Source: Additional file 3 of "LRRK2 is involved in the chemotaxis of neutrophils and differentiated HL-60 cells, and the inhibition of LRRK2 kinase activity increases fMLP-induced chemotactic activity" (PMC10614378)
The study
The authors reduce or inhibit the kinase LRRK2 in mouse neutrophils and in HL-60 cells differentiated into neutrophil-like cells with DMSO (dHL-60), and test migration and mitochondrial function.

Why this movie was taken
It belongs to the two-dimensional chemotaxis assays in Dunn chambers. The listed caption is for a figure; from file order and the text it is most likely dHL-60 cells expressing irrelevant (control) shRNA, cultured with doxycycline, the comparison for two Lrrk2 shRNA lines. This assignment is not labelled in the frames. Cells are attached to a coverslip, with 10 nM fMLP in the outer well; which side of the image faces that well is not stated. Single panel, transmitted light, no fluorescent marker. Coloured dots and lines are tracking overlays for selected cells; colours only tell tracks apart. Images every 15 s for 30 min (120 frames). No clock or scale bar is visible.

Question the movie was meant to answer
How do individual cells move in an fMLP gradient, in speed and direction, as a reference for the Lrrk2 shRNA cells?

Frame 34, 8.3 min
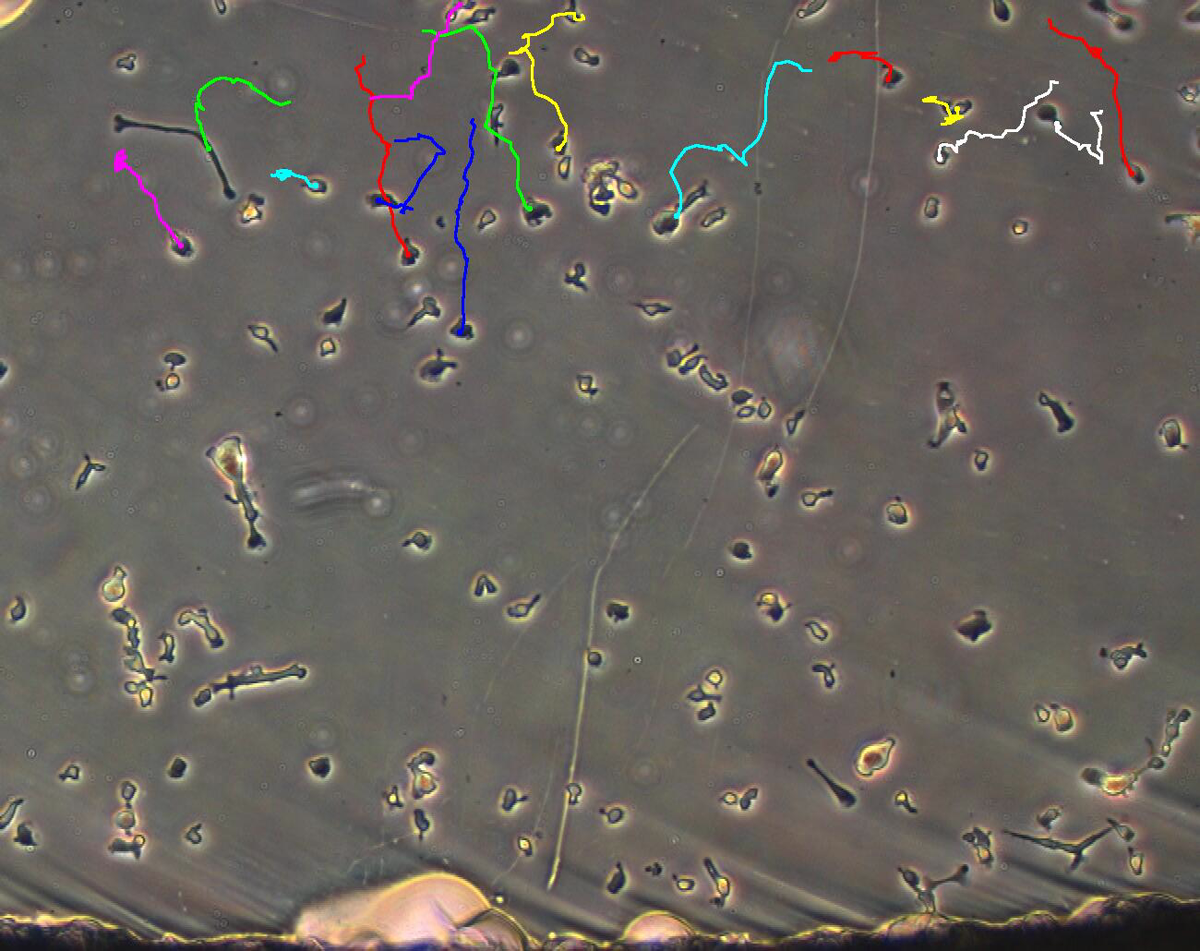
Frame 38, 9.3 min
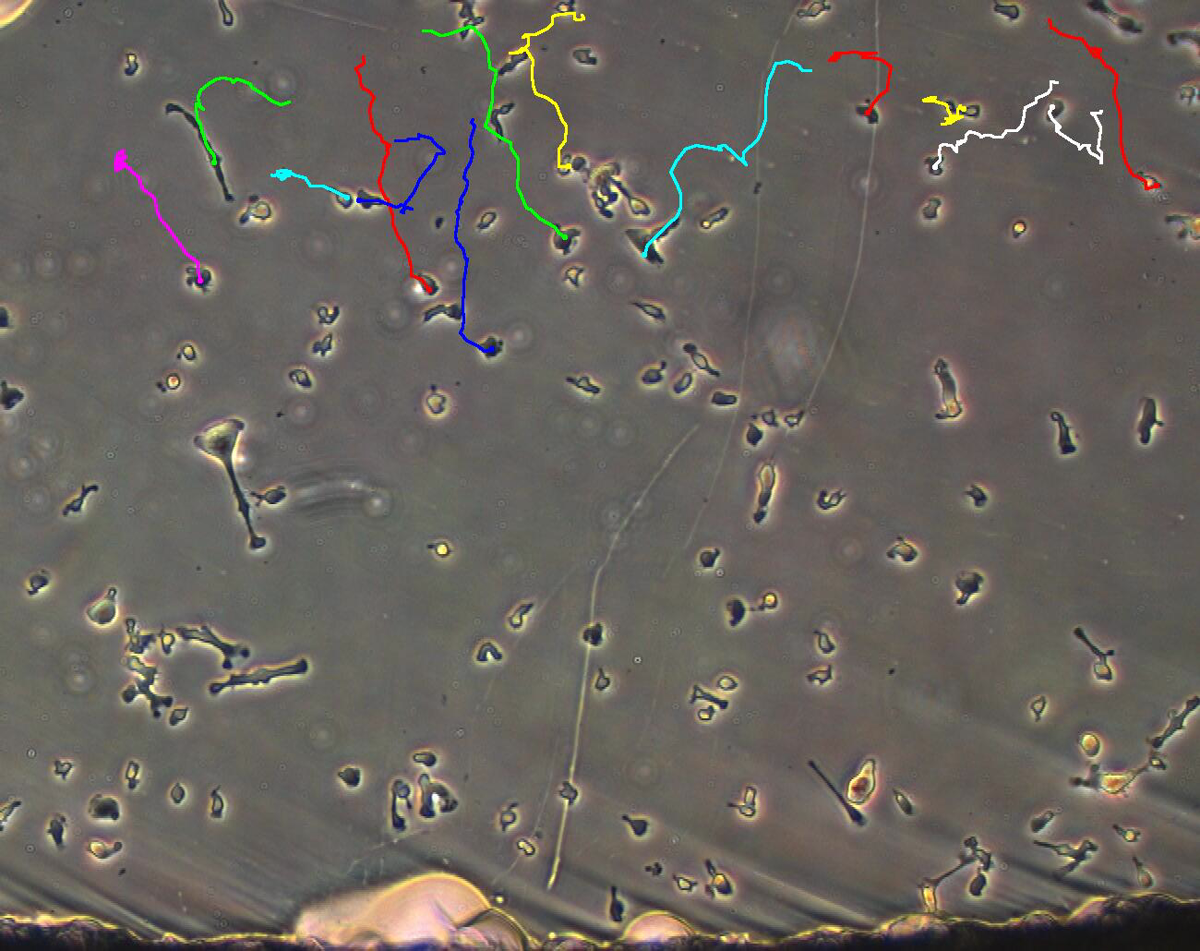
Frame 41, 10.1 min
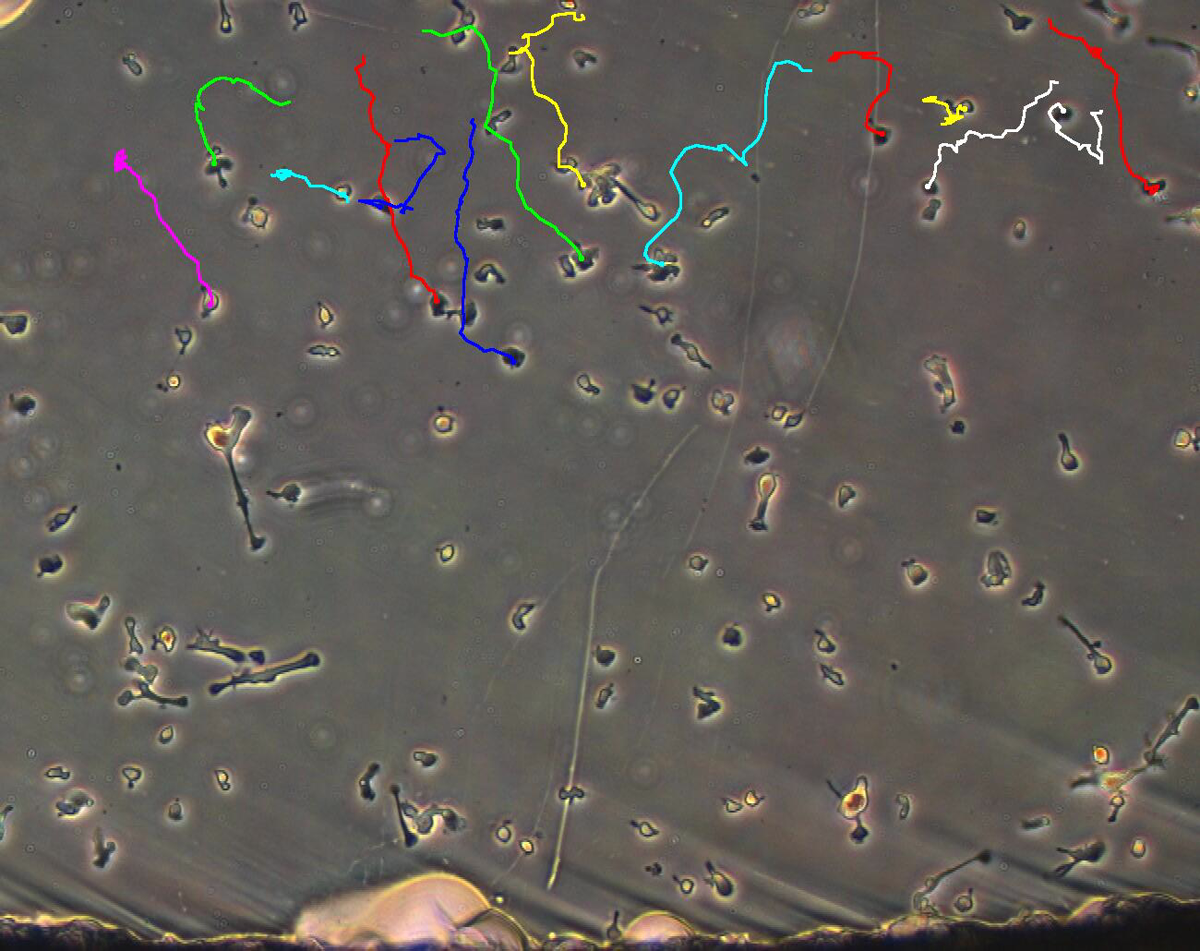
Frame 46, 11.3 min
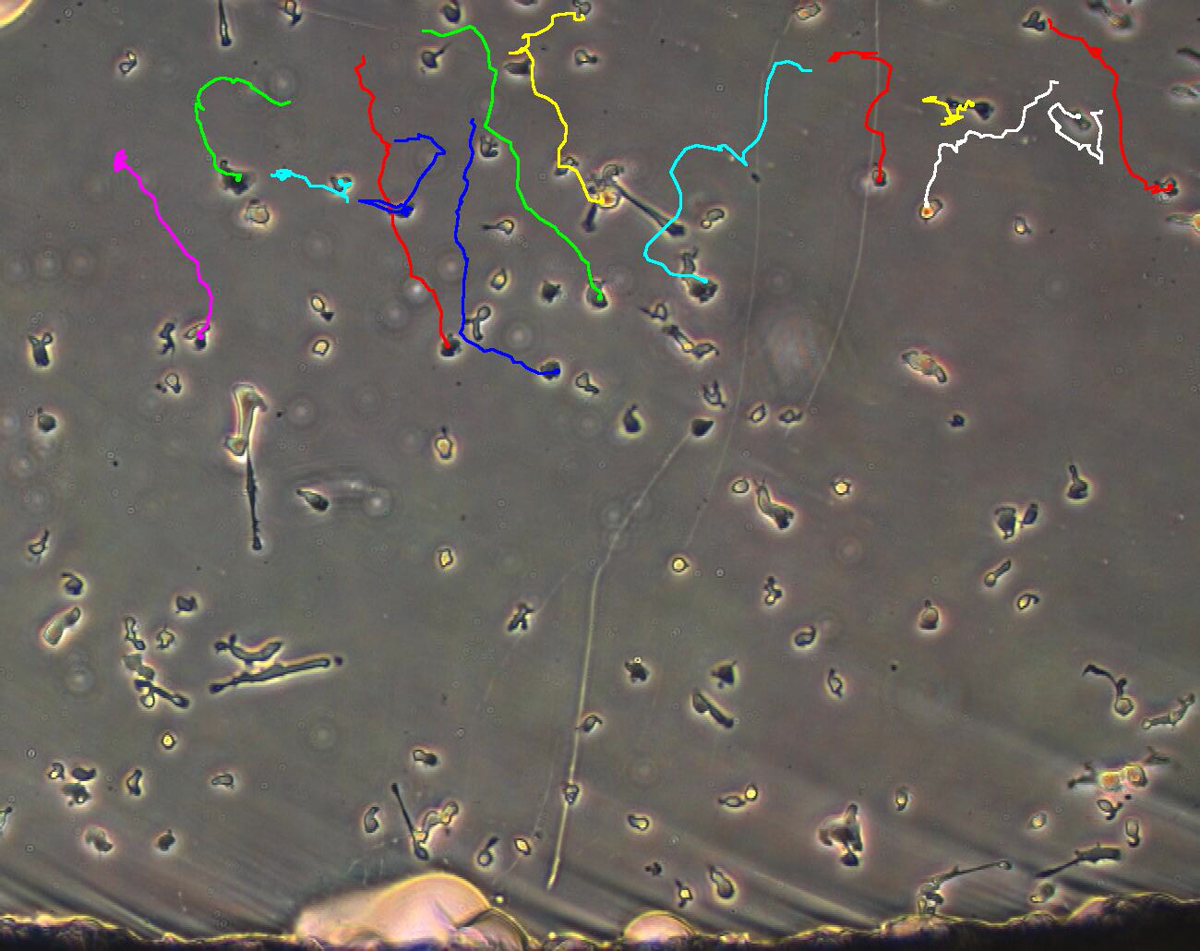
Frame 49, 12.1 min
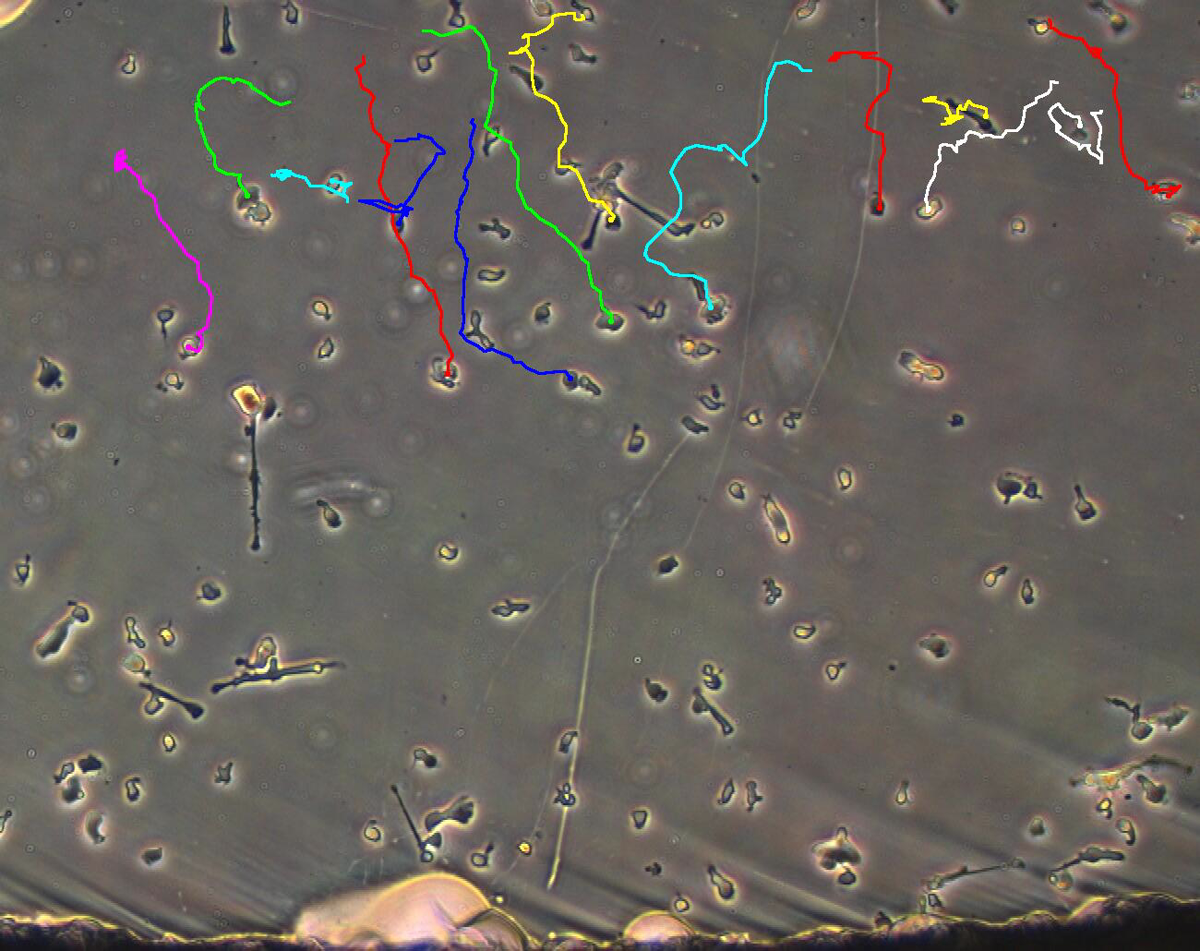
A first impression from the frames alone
Two of the straightest edgeward runs coincide with a pre-existing line on the substrate: possible contact guidance. Seen: a faint line is present from the first frame. The right-hand tracked cell descends almost straight where the upper part of this line runs, then stalls roughly where the line bends away. Late in the movie the leading crowd cell runs strongly edgeward almost on top of the lower part, while other runners stall, loop or turn sideways. Leukocytes can align with grooves and fibres in other settings. Inference: a scratch or fibre may have stabilised these fronts. This matters because the summary used the crowd cell's late run to argue against gradient decay; if it was guided by topography, that argument weakens. The line could instead be on another optical plane, with the overlap due to chance.

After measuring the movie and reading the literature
Scratch overlap does not explain straight cell runs
Several faint scratch-like lines cross this movie, but neither of the two cells said to follow them stays on one, only 16 of 31 cells near a line lean along it, and drawing the same lines on movies that lack them gives similar alignment, so guidance is not shown, though weak guidance is not excluded.

Two tests that would settle this cannot be run here: whether the lines lie in the cell plane, and how cells behave on deliberate scratches in uniform fMLP. What follows is what the pixels allow.

The lines are real and static but are at least four separate curved segments running roughly toward the dark edge. They are absent from 4 of 4 other movies that share the same optical blemishes, so they belong to this preparation. That they are scratches or fibres is inference.

Neither of the 2 named cells stays on its line. The right-hand cell runs 6-12 px beside line A, and a straight path describes it better than the curve does (spread 5.7 against 7.4 px). It stalls after leaving the line, where there is no sharp bend. The crowd cell weaves across line C, on average 17 px away. In fairness, its overall course fits C slightly better than a straight line (18.0 against 19.4 px).

Across all cells the evidence is mixed. Weighted by step, headings within 15 px are aligned with the lines (cos2θ 0.18) more than with shifted copies (about 0, rank 0.00). But only 16 of 31 tracks are positive (rank 0.24), mirrored copies give rank 0.16, and removing the pre-selected red cell gives 0.12 (rank 0.09), although its 10 px variant still ranks 0.03. The same lines drawn on four movies that lack them give cos2θ of 0.16-0.30 at 10 px, and one of four passes the same shift test at 0.03. Those movies have a stronger general edgeward bias, so they are imperfect controls. The test would have seen a 20% heading correction in at least 83% of injections; a weaker one is not excluded.

Lingering is the best remaining lead. Occupancy within 10 px is raised (rank 0.03, mirror 0.07), slow steps likewise (rank 0.06), weaker at 15 px. Close-ups show cells resting on line C and others crossing it freely. Crossing counts, 7 of 26 visits and 9 of 30, resemble shifted copies. The cause is untested.

Straight edgeward runs do not need the lines: 31 of 37 such windows here lie away from them, and all four line-free movies have a higher fraction of such windows. Because the lines run roughly in the direction of travel, some overlap is expected.

So this overlap is not good reason to discount the crowd cell's late run. That does not show that the gradient persisted.

The paper passages and Figs 1, 2 and 5 do not mention or plot this. Steering of HL-60 cells by engineered ridges is known (PMC9092214); nothing new is shown here.

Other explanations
1. Weak contact guidance, or sticking to the lines (about 23%). For: step-weighted cos2θ, raised occupancy and slow steps near lines; a cyan cell goes down line B for about 7 frames, then leaves it; small cells sit on line C, one elongated along it in frames 48-66. Against: per-cell count 16 of 31 (rank 0.24), mirror rank 0.16, uneven distance profile, a passing line-free movie. Untested: cause, plane and cell shape alignment.
2. Strong capture by the lines that made the two straight runs, as proposed (about 3%). Against: both paths; a 35% heading correction in all near cells would be detected. This does not test capture of one cell alone.
3. Optical dirt (about 2%). Against: absent from 4 of 4 movies sharing the other blemishes. A different plane within this chamber remains possible and would make the overlap chance.
Tracking error (overlays hide parts of tracked cells; close cells merge) adds noise to all of these.

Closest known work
PMC9092214 (opened, passages): differentiated HL-60 cells in 1 µM fMLP on nanoridges spaced 1.5 µm, with an electric field. Ridges steer actin waves locally; the field dominates in the long term. Same: HL-60-derived cells meeting topography and a global cue. Differs: engineered, fibronectin-coated ridges and an electric field, not isolated lines of unknown depth and an fMLP gradient. Left as new here: nothing shown.
PMC7642591 (not opened; search abstract): general review of contact guidance.
PMC10081505 (not opened; search abstract): breast cancer cells under contact guidance plus chemoattractant in 3D.

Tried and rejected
One continuous line: rejected. Camera or optics dirt: rejected. Reading head dots automatically failed, mostly returning static pieces of drawn path; drawn paths used instead. First cross-movie run returned nothing; redone at half resolution, so its detection differs from the main analysis. Per line, 15 px: A rank 0.05 (includes red), B 0.18, C 0.42, D 0.26; C along-line bias rank 0.07-0.09 and occupancy 0.04-0.07. Speed on lines does not differ (8.6 against 9.5 px per 3 frames, rank 0.67). Dwell time in the 12 px zone is near the top of its null: 7.1 frames, 5-95% 3.9-7.3. Copies overlap, so ranks are not p values; many variants, no correction. No scale bar; lengths in pixels.

